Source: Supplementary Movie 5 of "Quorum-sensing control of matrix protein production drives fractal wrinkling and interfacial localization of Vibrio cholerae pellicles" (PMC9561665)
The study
The authors grow V. cholerae as pellicles, bacterial communities at the interface between liquid growth medium and a mineral oil overlay, and test how matrix proteins and quorum-sensing (cell-cell signalling) regulators affect the form of the pellicle.

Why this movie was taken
It is part of the set on quorum-sensing mutants. The strain carries luxO D61E, encoding a phospho-mimetic of the regulator LuxO that locks cells in the low-cell-density signalling state, in a wildtype rather than matrix-overproducing rugose background. Cells were inoculated at low density into a well of a 12-well plate (LB, 14 mm deep, room temperature) and photographed from above with a single-lens reflex camera and 105 mm lens. There is one panel, a circular top view, with no fluorescent marker or colour code. The printed clock runs from 24:00 h to 82:00 h over 88 frames, about 40 min apart if evenly spaced. Scale bar 5 mm.

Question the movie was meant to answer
Does this strain form a pellicle at the interface, and what does its surface look like over time?

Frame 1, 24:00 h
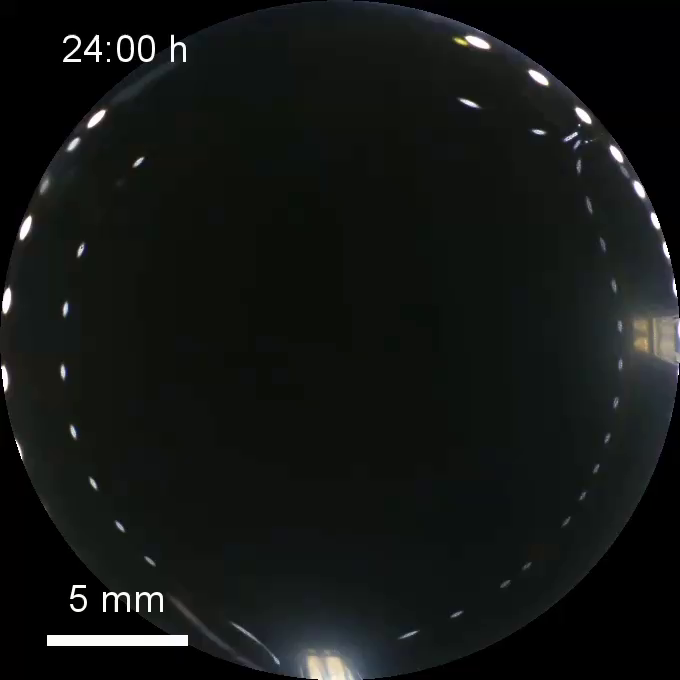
The system is a *Vibrio cholerae* culture growing beneath mineral oil, where cells can colonise the liquid-oil interface and build a pellicle. In other work, cells secrete the polysaccharide VPS and matrix proteins: RbmA links neighbouring cells, while Bap1 and RbmC contribute to adhesion, and Bap1 to the film's surface properties. As such a film grows while confined by the well wall, compression can buckle it into wrinkles.

Quorum sensing normally restrains this programme. At low density, phosphorylated LuxO drives the Qrr small RNAs, which block HapR production and so relieve repression of matrix genes; at high density, LuxO is dephosphorylated and HapR accumulates. LuxO D61E mimics the phosphorylated form, so these cells should keep the matrix programme available even when crowded. The movie asks whether that suffices for a pellicle without the rugose background's matrix overproduction.

At 24 h, the population has built no pellicle that I can recognise: the interior is uniformly dark, with no scattering patches, opaque film or wrinkles, and the bright spots near the rim are lamp reflections. Cells have probably multiplied in the medium and may already occupy the interface, but sparse cells or a thin, smooth film could escape detection in this unlabelled view.

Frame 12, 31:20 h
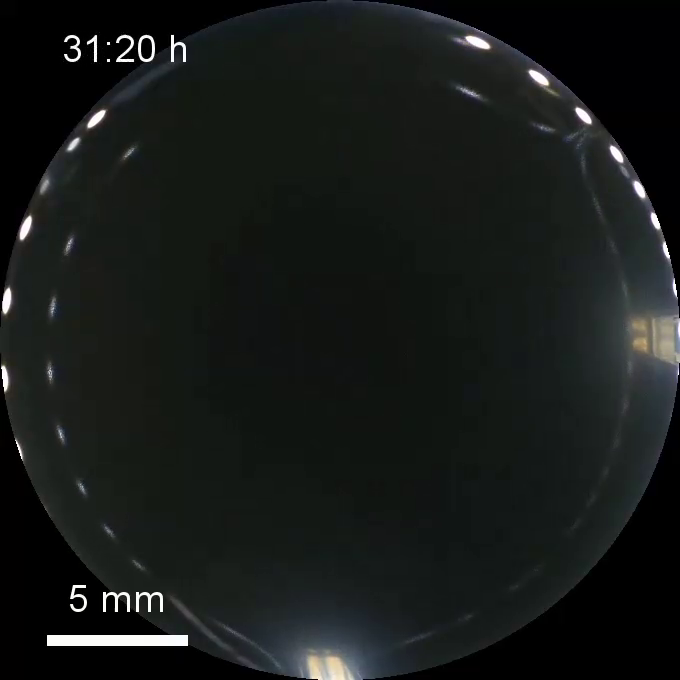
The cells are probably beginning to cover the liquid-oil interface, although no opaque pellicle or wrinkle is visible yet. The evidence is in the inner ring of lamp reflections, which most likely comes from the curved interface near the wall. These mirror images stay sharp until about 28 h, then stretch, dim and turn grainy, and along one side they merge into a nearly continuous streak. The outer reflections stay crisp, so focus and lighting are not the cause. A smooth fluid interface is becoming finely textured, as expected if cells and matrix are packing into a thin film.

The inner reflections also creep toward the wall at a nearly steady 0.07 mm/h, about half a millimetre by 31:20 h, and they do so from the first hours, before they blur. The meniscus is therefore already changing shape while the interface still mirrors the lamps. Adsorbed cells, matrix proteins or secreted surface-active molecules could lower interfacial tension, but a slow change in liquid level would fit the steady rate as well. The interior lightens only slightly, consistent with modest scattering from growing cells.

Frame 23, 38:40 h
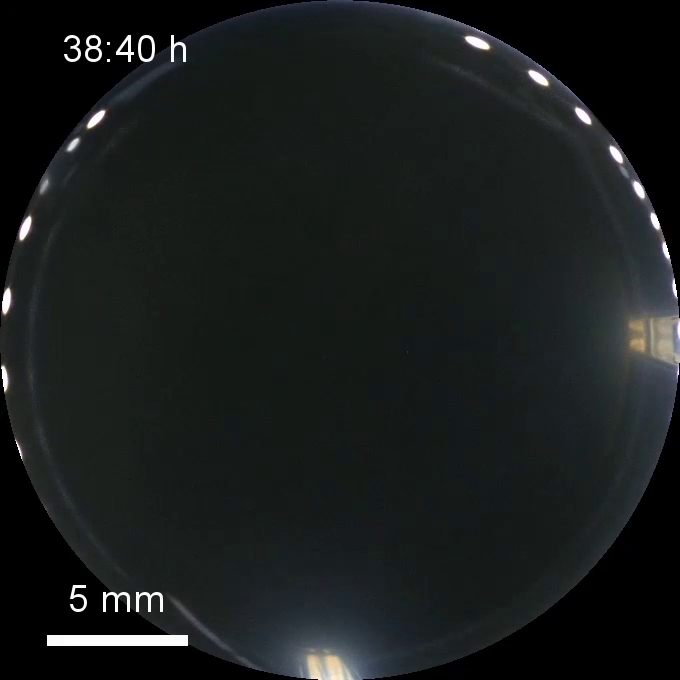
The cells are probably spreading as a thin layer over the liquid-oil interface, roughening the surface without yet buckling it. From 31:20 h the separate inner reflections fade and lengthen, and by about 36-37 h they have run together into a faint, even band that persists at 38:40 h, while the outer reflections stay sharp. The interface now scatters light rather than mirroring it, as expected if cells and matrix occupy much of it at a scale too fine to resolve, although the band cannot show whether the layer is continuous. Growth in the medium below would not readily blur reflections from the interface itself, so this strengthens the earlier reading.

Beside the wall, the band moves outward by roughly another 0.5-0.7 mm and its forked kink smooths away, so the meniscus keeps changing shape at about the earlier pace, through lower interfacial tension or a changing liquid level. The centre lightens slightly but forms no wrinkles: growth has probably not yet built enough compressive stress in a cohesive film, or cells still rearrange and relieve it.

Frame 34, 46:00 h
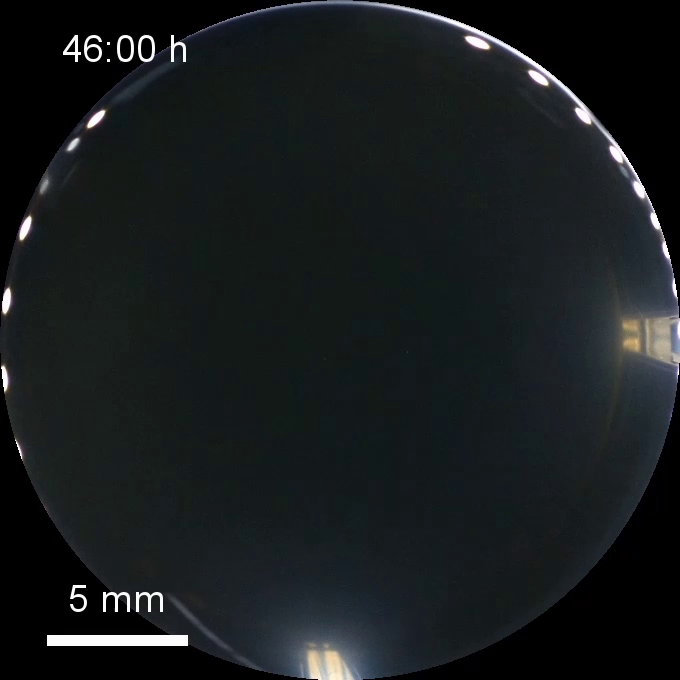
The interface keeps changing near the wall while the cells' layer still shows no wrinkle. The faint inner band does not simply fade in place: it continues outward and reaches the reflections at the wall by about 41-42 h, some 1.5 mm from where it stood at 24 h, weakening as it goes, and is essentially gone by 46:00 h. A flattening or shifting meniscus would produce this movement, while cells and matrix scattering the light more diffusely would add to the dimming. The outer reflections stay sharp.

From about 44 h a bright line grows along one arc of the wall, after the band has arrived there, and another faint arc near the wall creeps inward by a few tenths of a millimetre. These changes favour a reshaped meniscus, probably with altered wetting at the wall, but cells and matrix accumulating at the contact line could also scatter light there. Surface-active cells or matrix may drive the change in shape, though a falling liquid level remains possible.

The interior stays dark and unwrinkled, so any film remains thin or has not accumulated enough compressive stress to buckle visibly.

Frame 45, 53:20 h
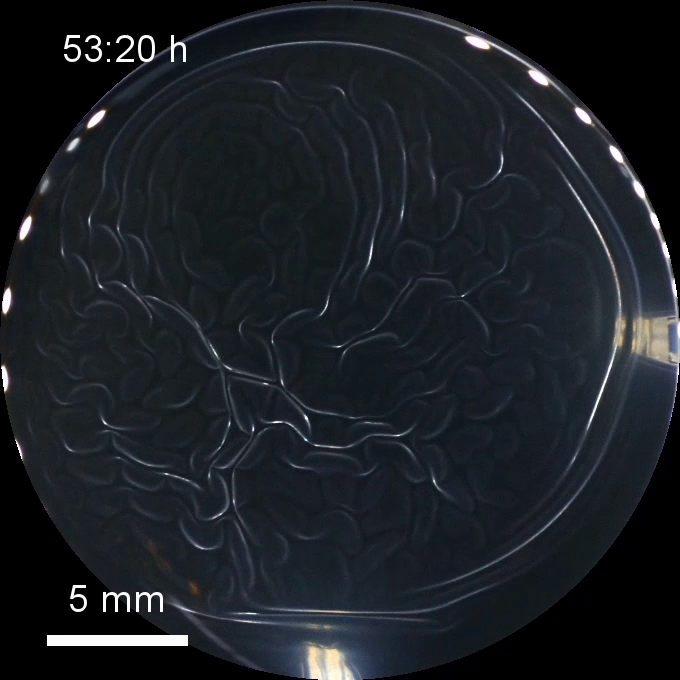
The cells have built a cohesive pellicle, and it has buckled. At 47:20 h the first faint wrinkles stand as a short stack of nearly straight lines about 1 mm apart, between the centre and one side of the wall. By 48:00 h wrinkles sweep across most of the film, and by 48:40 h long arcs follow the wall around much of it. Such coordinated spread within 80 minutes points to a mechanical instability of a connected elastic sheet, not the arrival of separate colonies. The film was therefore probably continuous before it became visible.

These primary wrinkles are fleeting. Between 48:00 and 49:20 h the pattern is almost wholly replaced, and some bundles reappear turned nearly at right angles, so the sheet is still mobile and its main compression shifts. Primary wrinkles that quickly give way to curved ridges are known from rugose pellicles, where growth against the chamber wall compresses the film [PMC8157956]. By 49:20 h deformation focuses into a sharp, already branching fold off-centre; short, curved wrinkles then fill the regions between, consistent with compression in several directions. The pattern meanwhile creeps outward, fast at first and slowing about fourfold by 53 h, and carries the wall-parallel ridges roughly 1 mm toward the wall.

LuxO D61E cells thus form a wrinkled pellicle without the rugose background, probably through sustained matrix production, though this movie lacks a parental control.

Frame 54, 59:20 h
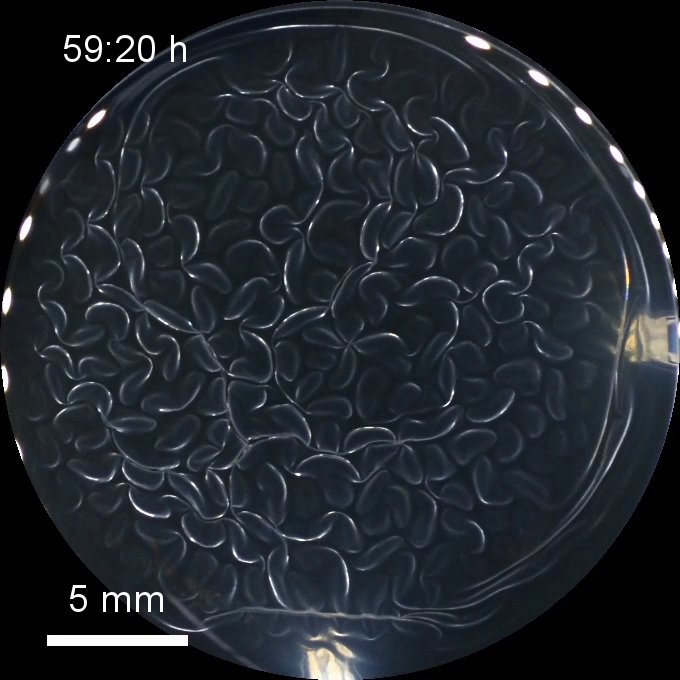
The pellicle now locks in its buckling pattern. At 53:20 h the wrinkles still shift appreciably within 40 minutes; by about 57 h the interior has stopped moving measurably and nearly every ridge keeps its place from one frame to the next. The cells probably keep adding area faster than the boundary allows, and the compression looks increasingly biaxial. A set of long, parallel wrinkles holds until about 56:00 h, then pinches and breaks by 58:00 h into short, curved, bean-shaped bulges about 1-2 mm long. Beside them, a fainter patch that already carries low bulges at 53:20 h gains contrast over the same hours; that film was probably thinner, or partly relieved of stress by the neighbouring folds.

The first branched folds persist in part, but bend and become borders between bulges, so the sheet remodels them rather than only deepening them. The edge stays mobile longer: the wall-parallel ridges multiply, become wavy and continue outward by about half a millimetre, while short wrinkles invade the smooth margin, as expected if circumferential compression joins the radial compression.

Continued growth and matrix secretion by LuxO D61E cells could drive all this, but the movie measures neither, and whether bulges point into oil or medium is unclear from above.

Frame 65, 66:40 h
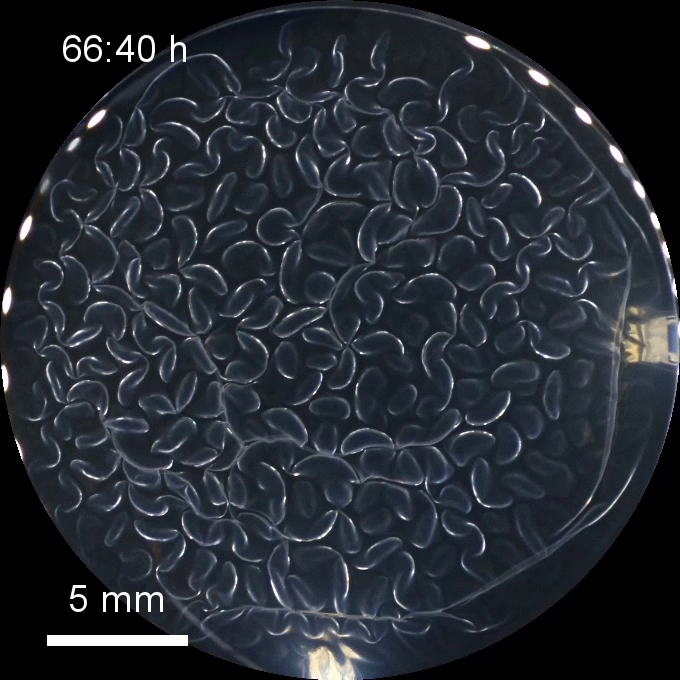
The pellicle has largely locked in its interior buckling pattern, and the main remodelling has moved to its edge. Most bulges keep their neighbours and 1-2 mm size while their outlines sharpen, as expected if cells and matrix keep adding area that deepens existing bulges. The older branched folds continue to break up: one beside the centre separates into a bean-shaped bulge by about 63 h, and others survive mainly as borders between bulges.

Near the wall, parallel ridges run together. Along one stretch, two or more neighbouring ridges merge between about 60:40 and 63:20 h into a single straight, flat-looking band, a chord across the margin. This is what a wrinkle-to-fold transition would do: excess length from several wrinkles collapses into one deep fold. Similar local transitions along straight boundaries are known from rugose pellicles [PMC8157956]. At one end of the chord, a leftover ridge still slides toward the wall, by about half a millimetre. The smooth arc facing the other side of the well has approached the wall and is gone by about 61 h, and short ridges pointing toward the wall take its place, which strengthens the case for circumferential compression. A shifting contact line could also reshape this margin, and I see no tear or clear detachment.

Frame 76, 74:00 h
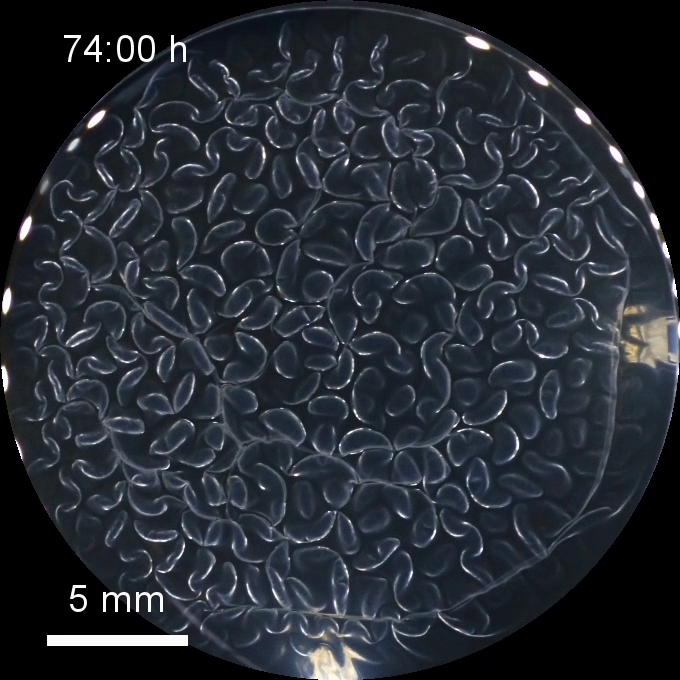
The pellicle is probably still gaining area, now mainly by filling out and subdividing the bulges it already has. Most interior bulges keep their places and neighbours, but many open crescents become closed ovals with clearer tops, as expected if they stand higher and meet the flat film more steeply. Some bulges also gain creases of their own, including an elongated one along an old fold line, and the wall-pointing ridges pinch into short segments. Continued growth and matrix production probably drive this, though neither is measured.

Faint rounded bulges become clearer in the smoother zone beside the chord-like fold, where the film may be thinner or was less compressed. The chord barely moves, but fine creases now cross it and continue toward the wall. Pellicle therefore lies on both sides, making the chord a fold rather than a free edge, and the creases imply compression along it. Outside one end of the chord, the leftover ridge keeps sliding outward, from about 0.6 to 0.3 mm from the wall, and fades away there by about 74 h, so the margin still remodels while the interior is fixed.

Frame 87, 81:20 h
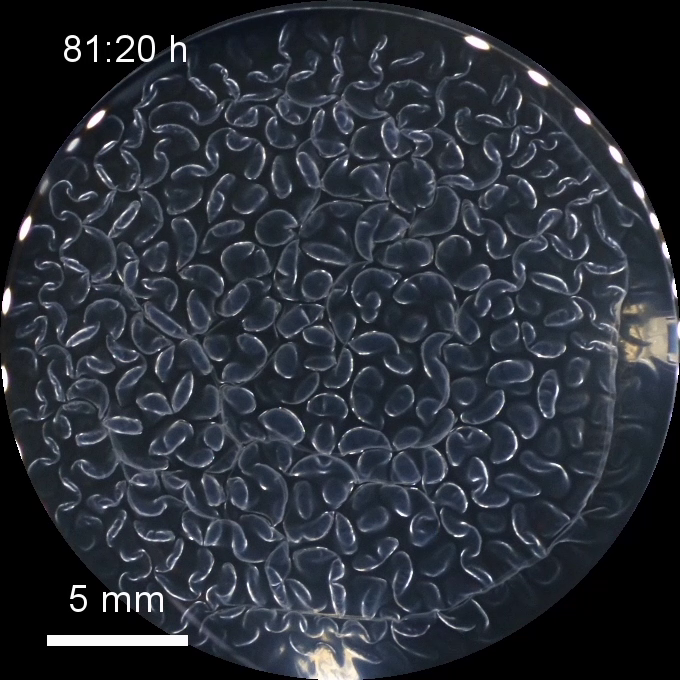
The pellicle is probably still gaining area, and its existing bulges increasingly take it up by buckling a second time. Most interior bulges keep their footprints and neighbours, but several between the centre and the chord-like fold become notched or creased: a dent in one broad bulge deepens at its top, and the oval beside it folds into a hooked crest by about 78:40 h. Once neighbours hemmed in a bulge, continued growth and matrix production would probably crumple its skin, though a drop in pressure across the film could also dimple it.

In the smoother zone beside the chord, bulges sharpen further. Outside the chord, rounded bulges gradually emerge toward the wall and the remnant of the ridge at its end shrinks to a short crescent, so compression is spreading into the margin.

The pellicle shows no tearing, collapse or clear dispersal through 81:20 h. That persistence fits LuxO D61E sustaining matrix production, but without a parental control or a matrix reporter the movie cannot establish the cause.

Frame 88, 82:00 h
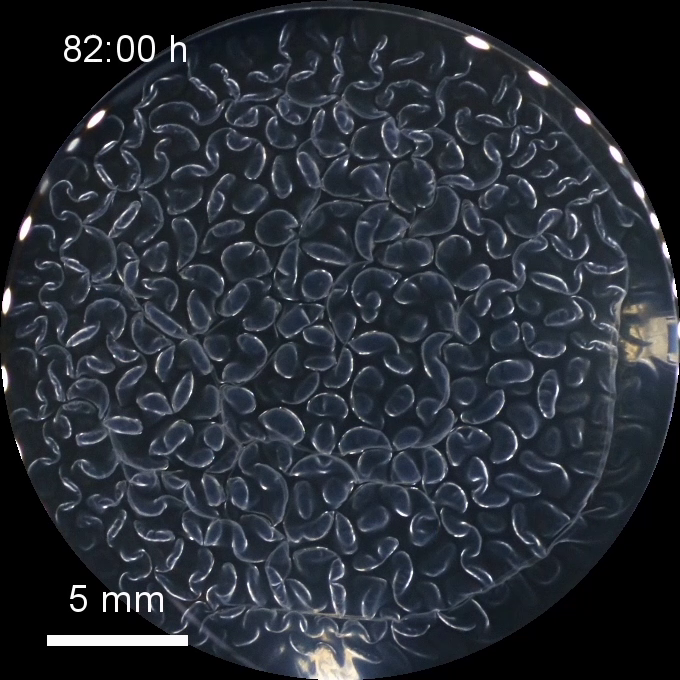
The pellicle does not visibly change in this last 40 minutes: bulges, creased crests and border folds keep their places and outlines, and the chord and margin hold still. Its remodelling now takes hours to show, whereas buckling at about 47-48 h spread across the well within an hour or two. Slow growth would fit, as would bulges hemmed in by their neighbours, so one still interval cannot show that growth has stopped.

The movie therefore answers its question: LuxO D61E cells do form a pellicle at the liquid-oil interface, which buckles into wrinkles and then closely packed bulges and remains intact at 82 h. This is consistent with low-density signalling sustaining matrix production and blocking dispersal. Locking LuxO is not the only route: in the study's ΔhapR movie, cells without this lock also form a pellicle, and it buckles by about 31 h and becomes more finely crumpled. Loss of HapR's restraint is therefore enough in that setting, but whether the normal parental strain would do the same needs its own well.

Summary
*V. cholerae* cells build a pellicle at the liquid-oil interface by growing and, from other work, secreting VPS and the proteins RbmA, RbmC and Bap1. LuxO D61E mimics phosphorylated LuxO, which should keep HapR low and matrix genes available in a dense culture. The population shows no visible film at 24:00 h. Interface reflections creep toward the wall from the start, blur from about 28 h and reach the wall by about 42 h: the meniscus is reshaping, and cells and matrix are probably covering the interface. The first wrinkles appear locally at 47:20 h and span most of the well by 48:00-48:40 h, which implies a sheet that was already connected. These wrinkles are replaced within an hour or so; sharp folds branch from about 49 h, and the pattern creeps outward until it locks at about 55-57 h. By 57-59 h most wrinkles have broken into bulges 1-2 mm long. Ridges beside the wall stay mobile longer; some merge into a chord-like fold and others slide into the wall. Bulges then close into ovals, crease, and spread into the margin. The pellicle is intact at 82:00 h. Growth of a confined film probably drives the compression, but neither mass nor matrix was measured.

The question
Yes. LuxO D61E cells form a pellicle without the rugose background, and the movie shows this clearly. No film is recognisable at 24:00 h or 38:40 h; the first wrinkles show at 47:20 h. The surface passes from smooth to short-lived parallel and arched wrinkles, then branched folds, then closely packed bulges (59:20 h), which become fuller and creased (74:00 and 82:00 h). The margin beside one arc of wall stays smoother. The movie only partly shows when the pellicle forms, because a thin, smooth film is hard to see. It does not show how the parental strain behaves, nor whether the film would disperse after 82 h. The study's ΔhapR movie shows that a pellicle also forms without the LuxO lock when HapR is absent.

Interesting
First, if LuxO D61E acted only by lowering HapR, it should resemble ΔhapR, and it does not. ΔhapR buckles by 31 h and crumples finely, whereas D61E buckles at 47 h and keeps mostly smooth bulges. In the companion movies D61E ΔhapR buckles at about 39:30 h and also stays smooth-bulged; removing *qrr1-4* from it brings buckling forward to about 30 h with crumpled bulges, and induced *qrr2* gives buckling only between 50 and 55:30 h. Qrr RNAs, held high by D61E, may therefore delay or soften the film independently of HapR. I am moderately sure of the pattern and unsure of the mechanism, since each is one well and inocula may differ. Replicates at matched density, with matrix-protein and stiffness measurements, would test it.

Second, the interface changes for about 20 h before buckling. The meniscus starts moving before reflections blur, so surface-active products or a falling liquid level may act before a film does. Interfacial rheology with confocal sampling, plus cell-free spent medium and a sterile well, would separate these.

Third, wrinkles wander for hours and then lock at about 55-57 h, while bulges crease only much later. The matrix may stiffen or set the shape, or neighbours may simply hem bulges in. The locking is clear, its cause is not. Tracking surface beads, height profiling, and cutting the film to see whether bulges relax would help, as would *rbmA* and *bap1* deletions.

